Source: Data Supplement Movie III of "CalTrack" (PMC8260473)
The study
The authors present CalTrack, a MatLab tool that extracts and measures fluorescent calcium transients from videos of heart muscle cells, including human induced pluripotent stem cell-derived cardiomyocytes (iPSC-CMs) and adult guinea pig cardiomyocytes, with or without drugs or cardiomyopathy variants.

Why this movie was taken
It appears to belong to the part on imaging calcium and sarcomeres together in living iPSC-CMs. Two panels show the same field side by side. From their appearance, the left is the red calcium indicator RGECO (brighter when calcium rises) and the right is GFP on endogenous titin, which marks sarcomeres; both are shown in grey. The panels are not labelled. Genotype, treatment, pacing, frame rate and scale are not given for this file; it has 200 frames and no printed clock.

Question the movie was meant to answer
Can calcium signal and sarcomere movement be followed in the same cell, and how do they relate in time?

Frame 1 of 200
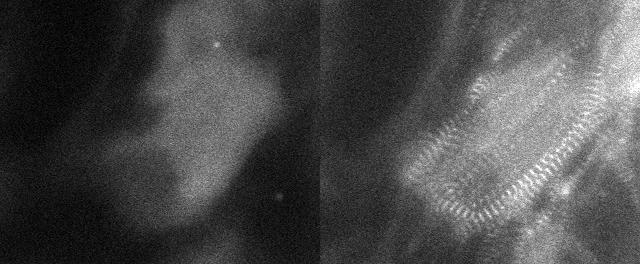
A human iPSC-derived cardiomyocyte fills the middle of the field, with its calcium signal (RGECO) and its contractile lattice (titin-GFP) apparently recorded side by side. In heart muscle generally, an action potential opens L-type calcium channels, and the entering calcium triggers release from the sarcoplasmic reticulum through ryanodine receptors. Calcium binds troponin C, myosin pulls on actin and sarcomeres shorten; SERCA and the sodium-calcium exchanger then clear calcium and the cell relaxes. Titin spans each half-sarcomere from Z-disc to M-line and acts as a spring, so the spacing of its stripes reports sarcomere length. The movie asks how the calcium rise and the shortening line up in time within one cell.

The cell has built well-registered myofibrils mainly along its margins, where regular titin stripes curve around one end, while its interior is more diffuse, a peripheral layout common in immature iPSC-CMs. RGECO is spread through the cytoplasm at a moderate level, and a rounded area dim in both channels is possibly the nucleus. Neighbours carry titin-GFP but little RGECO signal, probably because they express less indicator. The cell may be at rest between beats, but one frame cannot establish diastole; later brightness and stripe spacing must decide.

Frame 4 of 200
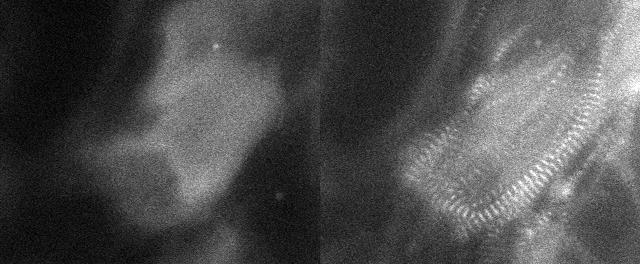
The cell is beginning a calcium transient, so the resting reading of the first frame now looks likely. RGECO hardly changes at first, then rises over the last two frames, mainly in the peripheral cytoplasm: the side margin, the strip beside the dim rounded area and the tapered end all brighten. This is probably the upstroke, with L-type calcium entry triggering sarcoplasmic reticulum release where the myofibrils and their release sites are densest.

A broad oval in the middle of the cell brightens less and now stands out against its surroundings. It may be the nucleus, since nuclear calcium generally lags cytosolic calcium as ions diffuse in through the pores; if so, the dim area I suggested earlier may not be the nucleus. A neighbour beyond the striped end also brightens, consistent with coupled or shared excitation.

The titin stripes show no clear shortening yet, as expected if calcium must first bind troponin C and recruit cross-bridges.

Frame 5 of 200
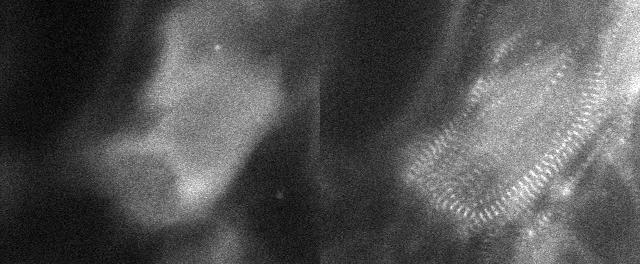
The cell is still in the upstroke of its calcium transient, and contraction is just starting. RGECO brightens further through the cytoplasm, most strongly near the striped end, with a smaller rise in the dim rounded area. Release may be strongest there, but a thicker cell or more indicator would also look brighter. The central oval gains least, although it began to rise with the rest of the cell, so its response is small rather than late.

The first movement appears at both ends. The titin stripes at the tip of the striped end draw about 8% closer together than at rest, and a bright spot at the other end shifts slightly, while the long striped margin stays put or bulges faintly outward. This fits troponin C releasing the thin filaments so that myosin can pull, starting in the sarcomeres of the tip. Calcium therefore rose before shortening by a frame or two.

Faint titin stripes overlie the dim rounded area, which weakens the first note's nuclear reading; the oval, largely unstriped, remains the better candidate.

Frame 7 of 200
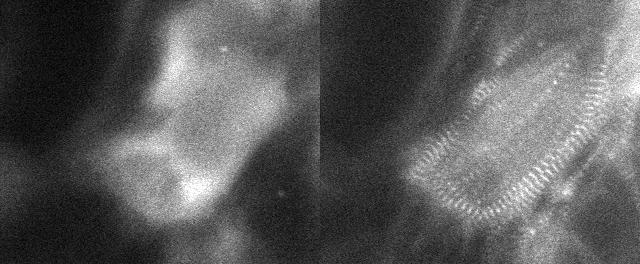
The cell is still loading its cytoplasm with calcium while clearly shortening, so contraction now overlaps the calcium upstroke. RGECO climbs in both frames, most at the patch beside the striped end and along the opposite side margin, with no plateau yet. Sarcoplasmic reticulum release plus calcium entry therefore probably still outpaces SERCA and the sodium-calcium exchanger, although slow indicator binding could also delay the apparent peak. The central oval gains little more and stands out as a dim region, as a nucleus with a small calcium response would.

The curved bundle of titin stripes at the cell's end slides toward the cell body, and a bright spot at the other end moves the same way, while spots on neighbouring cells shift much less. This fits cross-bridges pulling on uneven attachments, though pull from a coupled neighbour could add to it. The upper long margin moves outward with the cell, so part of the motion is displacement. Sarcomeres at the striped end are nevertheless shortening: their stripes are now about 10 to 15% closer than at rest, whereas those along the long margin have hardly changed.

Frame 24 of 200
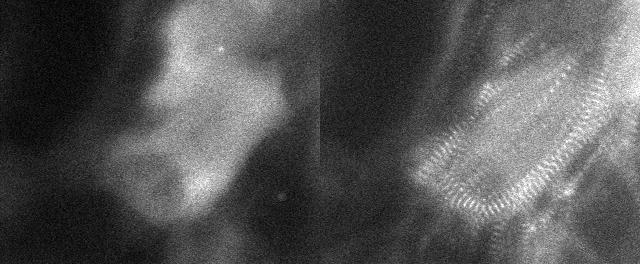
The cell has passed its calcium peak and is clearing calcium, while its striped end is still contracted. RGECO levels off between about frames 8 and 13, earliest around the dim rounded area and the patch beside the striped end, then falls more slowly than it rose. Release has therefore probably declined, with SERCA and the sodium-calcium exchanger now dominating, though slow unbinding from RGECO may stretch the decline. The central oval instead holds a low plateau and has scarcely fallen by frame 24, so it nearly matches its surroundings, as a nucleus would if its calcium drains late through the pores; this strengthens that reading.

The titin bundle at the striped end moves inward until about frame 13 and stays there, with stripes 10 to 20% closer than at rest, so sarcomere shortening outlasts the calcium peak, probably because cross-bridges and troponin-bound calcium let go slowly. The bright spot at the other end, however, reverses from about frame 15 and swings back toward the held end. The two ends therefore keep coming closer, and stripes along the long margin are also tighter by frame 24, so the rest of the cell may be shortening later than the striped end.

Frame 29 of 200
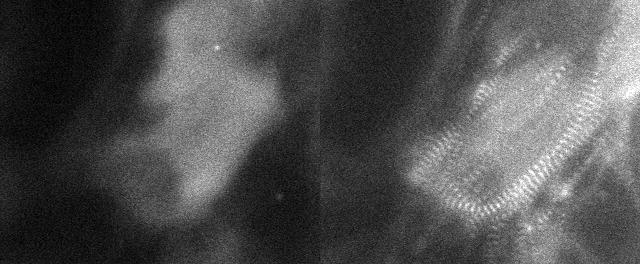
The cell keeps clearing calcium and reaches the turn from contraction to relaxation. RGECO falls steadily over these frames, most obviously in the patch beside the striped end that had been brightest, so SERCA and the sodium-calcium exchanger probably still outpace any remaining calcium entry or release. The cytoplasm has dropped nearly to the level of the central oval, which is now hard to pick out, as expected if nuclear calcium drains late.

The titin bundle at the striped end, held inward until about frame 24, slips back outward, while the far part of the long margin and the bright spot at the other end at first move the same way. The ends therefore remain close, nearest at about frames 25 to 26, and only then begin to separate. Stripes at the striped end stay clearly tighter than at rest through these frames, so much of the early outward slide is displacement of still-shortened sarcomeres, and their re-lengthening is only just starting by frame 29. This comes well after RGECO began to fall, consistent with cross-bridges detaching slowly as troponin C loses calcium.

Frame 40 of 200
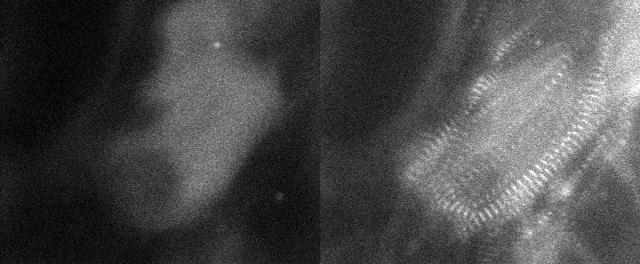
The cell is now in late relaxation: its calcium is falling towards rest while the two ends move apart. RGECO keeps dropping, more gently in the later frames, as expected when SERCA and the sodium-calcium exchanger have less calcium left to remove. The patch beside the striped end fades into the rest of the cytoplasm. The central oval falls last, several frames behind the cytoplasm, before it too approaches rest, as a slowly draining nucleus would.

The titin bundle continues outward at the striped end, while the bright spot at the other end moves the opposite way, mostly before frame 33, then nearly stops. A spot outside the cell stays put, so this is lengthening, not drift. The sarcomeres themselves re-lengthen: stripes at the curved end open from about 17% closer than rest at frame 29 to nearly their resting spacing by about frame 37, as cross-bridges detach and elastic elements, including titin, restore length. The striped end is still moving as RGECO flattens, so mechanical recovery lags calcium clearance.

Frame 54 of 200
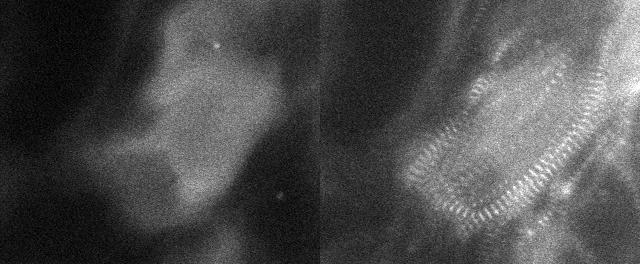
The cell is mechanically at rest through most of this interval, but its calcium stores are not silent, and a second full transient begins at the end. Whole-cell RGECO is low and nearly flat, yet around frames 45 to 49 a faint local rise starts along the notched side margin and spreads to the patch beside the striped end, reaching about 10 to 25% of a full transient at those sites before fading. The titin signal there hardly changes, so movement or focus is an unlikely cause. This is probably spontaneous sarcoplasmic reticulum release through ryanodine receptors that dies out without recruiting the whole cell; in other iPSC-CMs, local releases without a global transient are known (PMC3567046).

At frame 53 the strip beside the dim rounded area and the notched margin brighten first, and by frame 54 the rest of the peripheral cytoplasm follows. This repeats the first upstroke's order, so these regions are probably favoured early release sites. The central oval rises least and reappears as a relatively dim region.

A neighbour beyond the striped end brightens too, a frame or two earlier. The two upstrokes begin about 50 frames apart; pacing and spontaneous beating cannot be distinguished.

The titin bundle shows no clear inward movement at frame 54, so calcium again leads contraction.

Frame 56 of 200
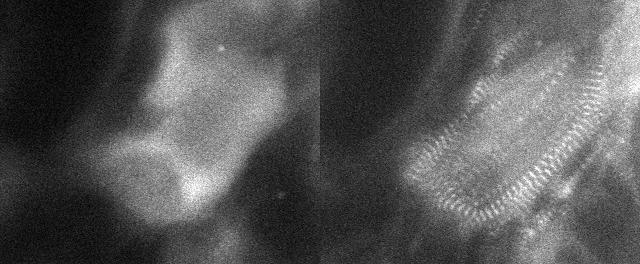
The cell is in the steep upstroke of its second calcium transient, and contraction is starting. RGECO climbs in both frames with no plateau, most at the patch beside the striped end, then along the notched margin, the opposite flank and the rim of the dim rounded area. Calcium entry and sarcoplasmic reticulum release therefore still outpace SERCA and the sodium-calcium exchanger. The same regions lead as in the first beat, so the pattern is a stable feature of this cell, whether from release-site density, thickness or indicator content. The central oval brightens much less but in step with the rest, so a nuclear reading must rest on its small response and slow decline rather than on a late start.

The bright spot at the far end shifts slightly at frame 55 and more clearly by frame 56, while a spot outside the cell stays nearly put. Stripes at the tip of the striped end are already closer at frame 55 and about 15% closer than at rest by frame 56, with the curve beginning to follow. Sarcomere shortening thus trails the first calcium rise by about two frames, probably while troponin C binds calcium and cross-bridges build force.

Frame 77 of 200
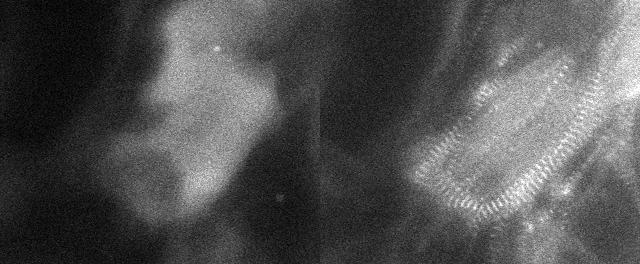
The cell passes its second calcium peak and clears calcium, yet it keeps shortening as calcium falls. RGECO peaks around frames 59 to 63 in most regions, then declines by frame 77. SERCA and the sodium-calcium exchanger now probably outpace release and entry. The rim of the dim rounded area fades early again, while the central oval holds its low plateau almost to the end and so comes to match its surroundings, as a slowly draining nucleus would.

The titin bundle at the striped end is drawn inward by about frame 59, and its stripes stay 10 to 20% closer than at rest throughout. Until frame 63 the bright spot at the other end moves the same way, so the cell is partly being shifted as a whole. From about frame 67 the spot and the opposite flank swing back toward the striped end, bringing the ends closest at about frame 75, just before the tip starts to slip outward. Stripes along the long margin are also tightest late in the beat. The striped end therefore probably shortens first and the rest of the cell later, with cross-bridges outlasting the calcium peak, although easing pull from a neighbour could add to the swing.

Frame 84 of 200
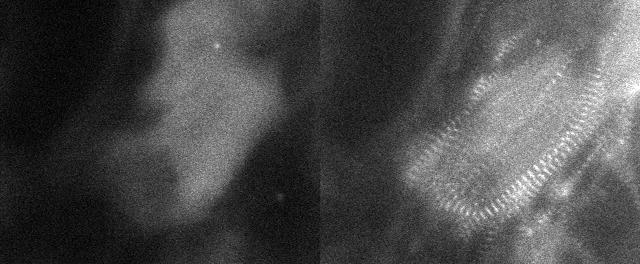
The cell now relaxes from its second beat, with its ends moving apart while calcium is still falling. RGECO declines in every region, and the bright patch beside the striped end fades most. The central oval is almost lost against the cytoplasm, as in the first beat, so SERCA and the sodium-calcium exchanger have probably brought cytoplasmic calcium down near the slower-draining nuclear level.

The tip of the striped end, already slipping at frame 77, keeps sliding outward, and the curved titin bundle follows from around frame 79 and is still moving at frame 84. The bright spot at the other end moves the opposite way, mostly by frame 81, then slows, while the spot outside the cell stays put. This is therefore lengthening, again well after calcium began to fall, and the sarcomeres show it: stripes around the curve open from about 17% closer than rest to nearly their resting spacing by frame 84. Cross-bridges are probably detaching while titin and other elastic elements restore length. The delay after upstroke resembles the first beat, suggesting a reproducible calcium-to-relaxation lag.

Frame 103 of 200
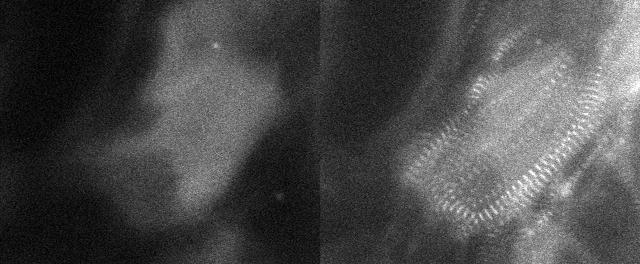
The cell finishes relaxing from its second beat, rests with brief local calcium releases, then begins a third transient at the very end. Whole-cell RGECO drifts down to a low, nearly flat level by about frame 93. Between about frames 94 and 101, however, a neighbour beyond the striped end brightens to some 40% of its full transient and subsides, and two small spots in this cell, one near its far end and one beside the rounded area, rise and fade at about the same time. The titin signal hardly changes there, so these are probably spontaneous local sarcoplasmic reticulum releases in diastole, as at frames 45 to 49 but at other sites, and they fail to trigger a whole-cell beat.

At frame 103 the strip beside the dim rounded area and the notched margin brighten, and the neighbour rises again. These regions led both earlier upstrokes.

The titin bundle moves outward only a little more before settling, so the sarcomeres have probably regained their resting length before the next activation. Its stripes show no clear inward movement at frame 103, so calcium again appears to rise first. The upstrokes now recur every 50 frames to within a fraction of a frame; this regularity suits pacing but does not exclude steady spontaneous beating.

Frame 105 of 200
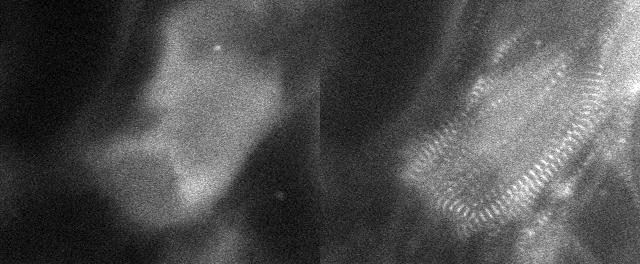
The cell is in the steep upstroke of its third calcium transient, and contraction is beginning. RGECO rises in both frames, faster in the second, without a plateau: most at the patch beside the striped end, then along the notched margin, the opposite flank and the strip beside the dim rounded area. Calcium entry and sarcoplasmic reticulum release are therefore probably outpacing SERCA and the sodium-calcium exchanger. The central oval again rises with them but by much less.

The bright spot at the far end barely moves at frame 104, then shifts toward the long striped margin by frame 105, while the spot outside the cell moves little. The curved end hardly moves, yet stripes at the tip of the striped end are already about 10% closer than at rest, so local shortening precedes gross displacement there. Calcium thus leads visible contraction by one to two frames for a third time, consistent with time for troponin C to bind calcium and cross-bridges to build force.

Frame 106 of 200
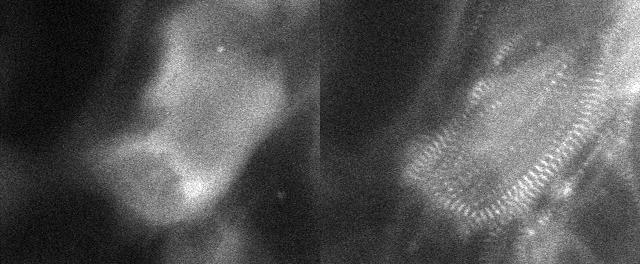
The cell is still in the steep upstroke of its third calcium transient, and contraction now engages the striped end. RGECO makes another large jump in a single frame, most at the patch beside the striped end and along the strip bordering the dim rounded area, then at the notched margin and opposite flank. Sarcoplasmic reticulum release plus calcium entry therefore probably still far outpaces removal. The central oval gains much less and its contrast with the cytoplasm sharpens, as a nucleus with a small calcium response would.

The curved titin bundle, nearly still at frame 105, now shifts inward toward the cell body, and the bright spot moves further toward the long striped margin, while the spot outside the cell moves little. Force is therefore probably rising as troponin C fills and cross-bridges attach, although the flank shifts outward too, so part of this is displacement of the whole cell. Sarcomeres at the tip have shortened further, to stripes roughly 15% closer than at rest, while those along the long margin have barely changed, so activation or load is uneven within the cell.

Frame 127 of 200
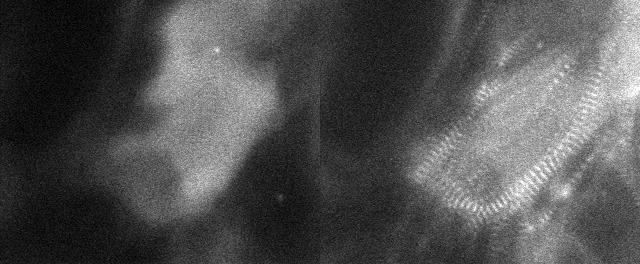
The cell passes its third calcium peak and clears calcium, while contraction outlasts the peak for a third time. RGECO crests around frames 109 to 113, then falls unevenly: the rounded area and its bordering strip fade by about frame 117, while the patch beside the striped end and the notched margin stay bright until about frame 120. Local differences in SERCA, release or thickness could explain this. By frame 127 the cytoplasm has nearly dropped to the central oval's level, again as expected if a nucleus drains late.

The titin bundle at the striped end is pulled inward mostly by frame 109 and held until about frame 123, then its tip starts to slip outward. The bright spot at the other end moves the same way until about frame 113, then swings back toward the striped end, fastest after frame 120, as does the opposite flank. The ends are closest near frame 125, and stripes at the curve remain about 17% closer than at rest at frame 127, so sarcomeres stay shortened while calcium falls, probably because attached cross-bridges outlast the transient. Easing pull from a neighbour could contribute to the swing.

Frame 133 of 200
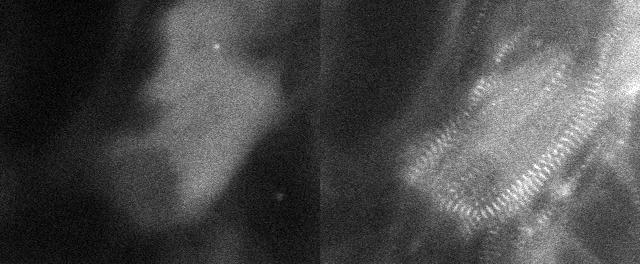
The cell now relaxes from its third beat, lengthening while its calcium is still falling. RGECO drops in every region, most visibly in the patch beside the striped end, and the central oval almost merges with the cytoplasm. SERCA and the sodium-calcium exchanger have probably brought cytoplasmic calcium close to the level of a slower-draining nucleus.

The bright spot at the far end, which had been swinging toward the striped end, turns around by about frame 128 and moves away steadily. The tip of the striped end continues to slide outward and the curved titin bundle follows at about frame 129, while the spot outside the cell hardly moves. The ends therefore separate, probably as cross-bridges detach and titin and other elastic elements restore length. Stripes along the curve, still tight at frame 127, open to nearly their resting spacing by frame 133, so the sarcomeres themselves are re-lengthening.

Lengthening begins roughly 25 frames after the calcium upstroke, as in the second beat, so the calcium-to-relaxation delay looks reproducible. That makes a timed feature of the contraction cycle likelier than a chance tug from a neighbour, although a neighbour beating in step could still contribute.

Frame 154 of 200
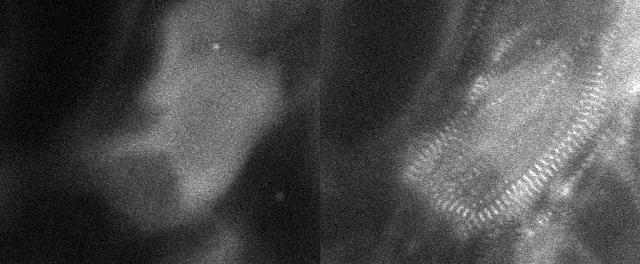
The cell completes its third relaxation, rests, leaks a little calcium locally, and launches a fourth transient at the very end. Whole-cell RGECO eases down and is nearly flat from about frame 143, so SERCA and the sodium-calcium exchanger are probably again balancing leak and entry. From about frame 147 to 152 a weak rise, near a tenth of a full transient, builds beside the patch at the striped end, probably another small diastolic sarcoplasmic reticulum release. At frame 153 the notched margin and the strip beside the dim rounded area brighten together with that site and a neighbour, and by frame 154 the rise is general. The central oval again gains least.

The titin bundle slides slightly further outward, then settles by about frame 143 and shows no clear inward pull at frame 154, so calcium once more appears to rise before contraction. Fine stripes remain visible across the rounded area, again arguing against it being the nucleus.

Four upstrokes lie 50.0 to 50.1 frames apart, each starting from a similar low calcium level and settled length. So little jitter, with neighbours rising almost together, makes pacing likelier than free-running beats, though a steady shared spontaneous rhythm is not excluded. The rhythm is slow enough for nearly full recovery between beats.

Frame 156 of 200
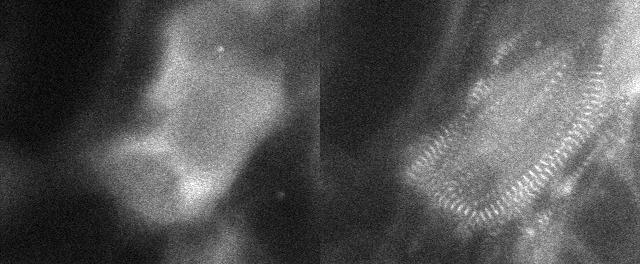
The cell is in the steep upstroke of its fourth calcium transient, and contraction is starting. RGECO climbs in both frames with no plateau, most at the patch beside the striped end and the strip bordering the rounded area, then along the notched margin and opposite flank. Calcium entry and sarcoplasmic reticulum release therefore probably still outpace SERCA and the sodium-calcium exchanger. The rounded area brightens moderately, while the central oval gains least and regains its outline, as a nucleus with a small calcium response would.

The bright spot at the far end shifts a little at frame 155, then moves clearly toward the long striped margin by frame 156, while the spot outside the cell moves little. The curved titin bundle shifts only slightly, but stripes at the tip of the striped end are about 10% closer than at rest by frame 155 and tighter still at frame 156. Shortening thus follows the first calcium rise by about two frames for a fourth time, probably while troponin C fills and cross-bridges build force, and the early motion is not only displacement of the whole cell.

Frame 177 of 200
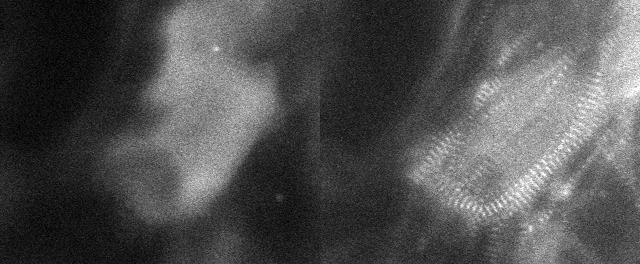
The cell passes its fourth calcium peak and clears calcium, while contraction again outlasts the peak. RGECO crests around frames 159 to 163, then the rounded area fades by frame 167, whereas the patch beside the striped end stays bright until about frame 170. This repeats the third beat's order, so local differences in SERCA, release or thickness look like stable features of the cell. By frame 177 the central oval is nearly lost again, as a slowly draining nucleus would be.

The titin bundle is drawn inward mostly by frame 159 and held through frame 173. The far-end spot first moves the same way, then swings back toward the held end, fastest after frame 170, so the ends come closer while calcium falls, probably because cross-bridges detach late. By frame 177 the striped end has slipped outward, but neighbouring spots shift slightly that way too, so relaxation may be starting alongside some tissue-wide displacement.

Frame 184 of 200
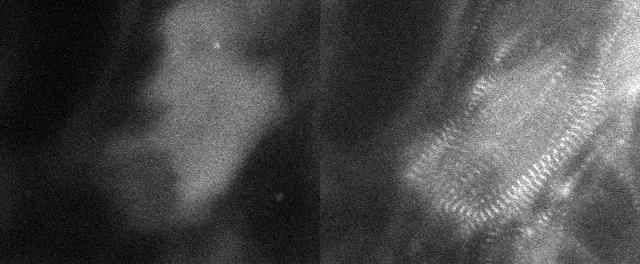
The cell now relaxes from its fourth beat, lengthening while its calcium is still falling. RGECO declines in every region, most visibly in the patch beside the striped end, until the cytoplasm is nearly even and the central oval is almost lost. SERCA and the sodium-calcium exchanger have probably again brought cytoplasmic calcium close to that of a slower-draining nucleus.

The titin bundle at the striped end, already slipping at frame 177, slides steadily outward, and the bright spot at the far end moves away from it from about frame 178, both nearly settled by frames 183 to 184. The spot outside the cell stays almost still, so the ends are truly separating, and the tissue-wide displacement I raised at frame 177 cannot be the main cause. Stripes on the curve open from about 17% closer than rest to near their resting spacing over these frames, so the sarcomeres re-lengthen as cross-bridges probably detach while titin and other elastic elements restore length.

Lengthening again begins roughly 25 frames after the upstroke, so this lag has held across successive beats.

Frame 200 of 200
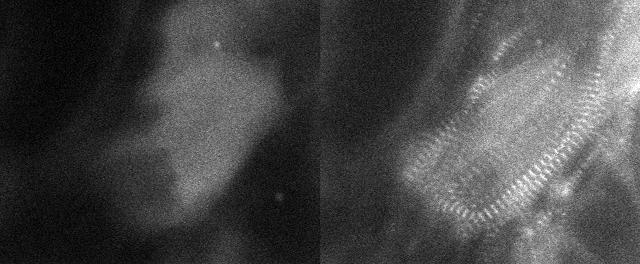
The cell finishes relaxing from its fourth beat and returns to mechanical rest, but local calcium release reappears before the movie ends. Whole-cell RGECO eases down until about frame 192 and then stays nearly flat. Within it, the notched side margin brightens weakly around frames 191 to 196, and from about frame 197 a crescent between the rounded area and the striped end rises by about a quarter above its resting level, still bright at frame 200. The titin signal there hardly changes, so these are probably spontaneous sarcoplasmic reticulum releases, as in the earlier rests, at sites that vary from one rest to the next. No fifth whole-cell transient appears; at the established rhythm it would be due just after frame 200, so this is not a missed beat.

The titin bundle slides only slightly further outward before settling, and the bright spot at the far end stays put, so the local releases move nothing visible and cross-bridges have probably mostly detached.

Across the movie, calcium and shortening can be followed together in one cell: calcium rises one or two frames before sarcomeres at the striped end shorten, their stripes draw up to 14 to 20% closer, and the shortening outlasts the calcium peak.

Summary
In this iPSC-derived cardiomyocyte, calcium release switches on contraction, and calcium removal followed by elastic recoil resets the cell. RGECO shows four transients, with upstrokes near frames 3, 53, 103 and 153. The intervals are 50.0 to 50.1 frames; without a frame rate this cannot be converted to seconds. Calcium crests around frames 8–13, 58–63, 108–113 and 158–163 in most of the cytoplasm, then falls more slowly than it rose, probably as SERCA and the sodium-calcium exchanger clear it. The titin-GFP bundle at the striped end is drawn inward mostly by the calcium peak and held while calcium falls; the far end first moves the same way, then swings back toward it, so the ends are closest near frames 25, 75, 125 and 175. They separate from about frames 27, 77, 127 and 177, and stripes at the striped end re-open from about frames 29, 79, 129 and 179, probably as cross-bridges detach and titin and other elastic elements recoil. The cell is mechanically near rest by about frames 40, 90, 140 and 190. Such regular beats, with neighbours rising almost together, make pacing likelier, but a shared spontaneous rhythm is not excluded.

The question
The movie answers this well in frames, though not in seconds. Both signals can be followed in one cell, and their order repeats over four beats. RGECO rises about one to two frames before visible shortening or movement (frames 3–5, 53–55, 103–105, 153–155). The sarcomeres do shorten: stripes draw about 14% closer at the tip of the striped end within about four frames of the upstroke, about 20% closer around the curve, and up to about 14% closer along the long margin, where the maximum comes later. Related paced titin-GFP cells shortened 11% on average (PMC6485312). Shortening outlasts the calcium peak (24, 77, 127, 177), and clear lengthening begins about 25 frames after the upstroke (24–29, 77–84, 127–133, 177–184). The exact lag is uncertain because the frame rate and channel synchrony are unknown and RGECO itself responds with a delay; focus changes could bias individual stripe readings.

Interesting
First, calcium is not quiet between beats. Small local rises appear at frames 45–49 (side margin to the patch beside the striped end), 94–101 (two spots in this cell and a stronger one in a neighbour), 147–152 and 191–200, at 10–25% of a full transient in this cell, without a matching titin change or visible contraction. They are probably spontaneous sarcoplasmic reticulum releases through ryanodine receptors, as known in other iPSC-CMs (PMC3567046); the event is fairly certain, the source is inferred. Blocking ryanodine receptors, or L-type channels separately, at a faster frame rate would test this.

Second, a central, largely unstriped oval starts to rise with the cytoplasm but only by about 35%, against roughly twofold elsewhere, holds a plateau, and falls to half about three to six frames later. In human stem-cell cardiomyocytes, nuclear calcium likewise starts with the cytosol but rises and decays more slowly (PMC6466844), so this is probably the nucleus (moderate confidence); out-of-focus cytoplasm could supply its fast rise. A nuclear dye and a nucleus-targeted indicator would test this.

Third, the cell does not shorten evenly: the striped end shortens first, and the far end swings toward it while calcium falls (frames 17–25, 67–75, 115–125, 165–175). The pattern repeats every beat (fairly confident), but its cause is unclear: uneven myofibril force or attachments, or pull from a neighbour. In other iPSC-CMs, coupled sarcomeres compete in a tug-of-war that is largely random from beat to beat (PMC13574337); the repeatability here points instead to a fixed feature of this cell or its surroundings. Isolated cells on micropatterns, with local stripe tracking and traction force microscopy, would distinguish these.

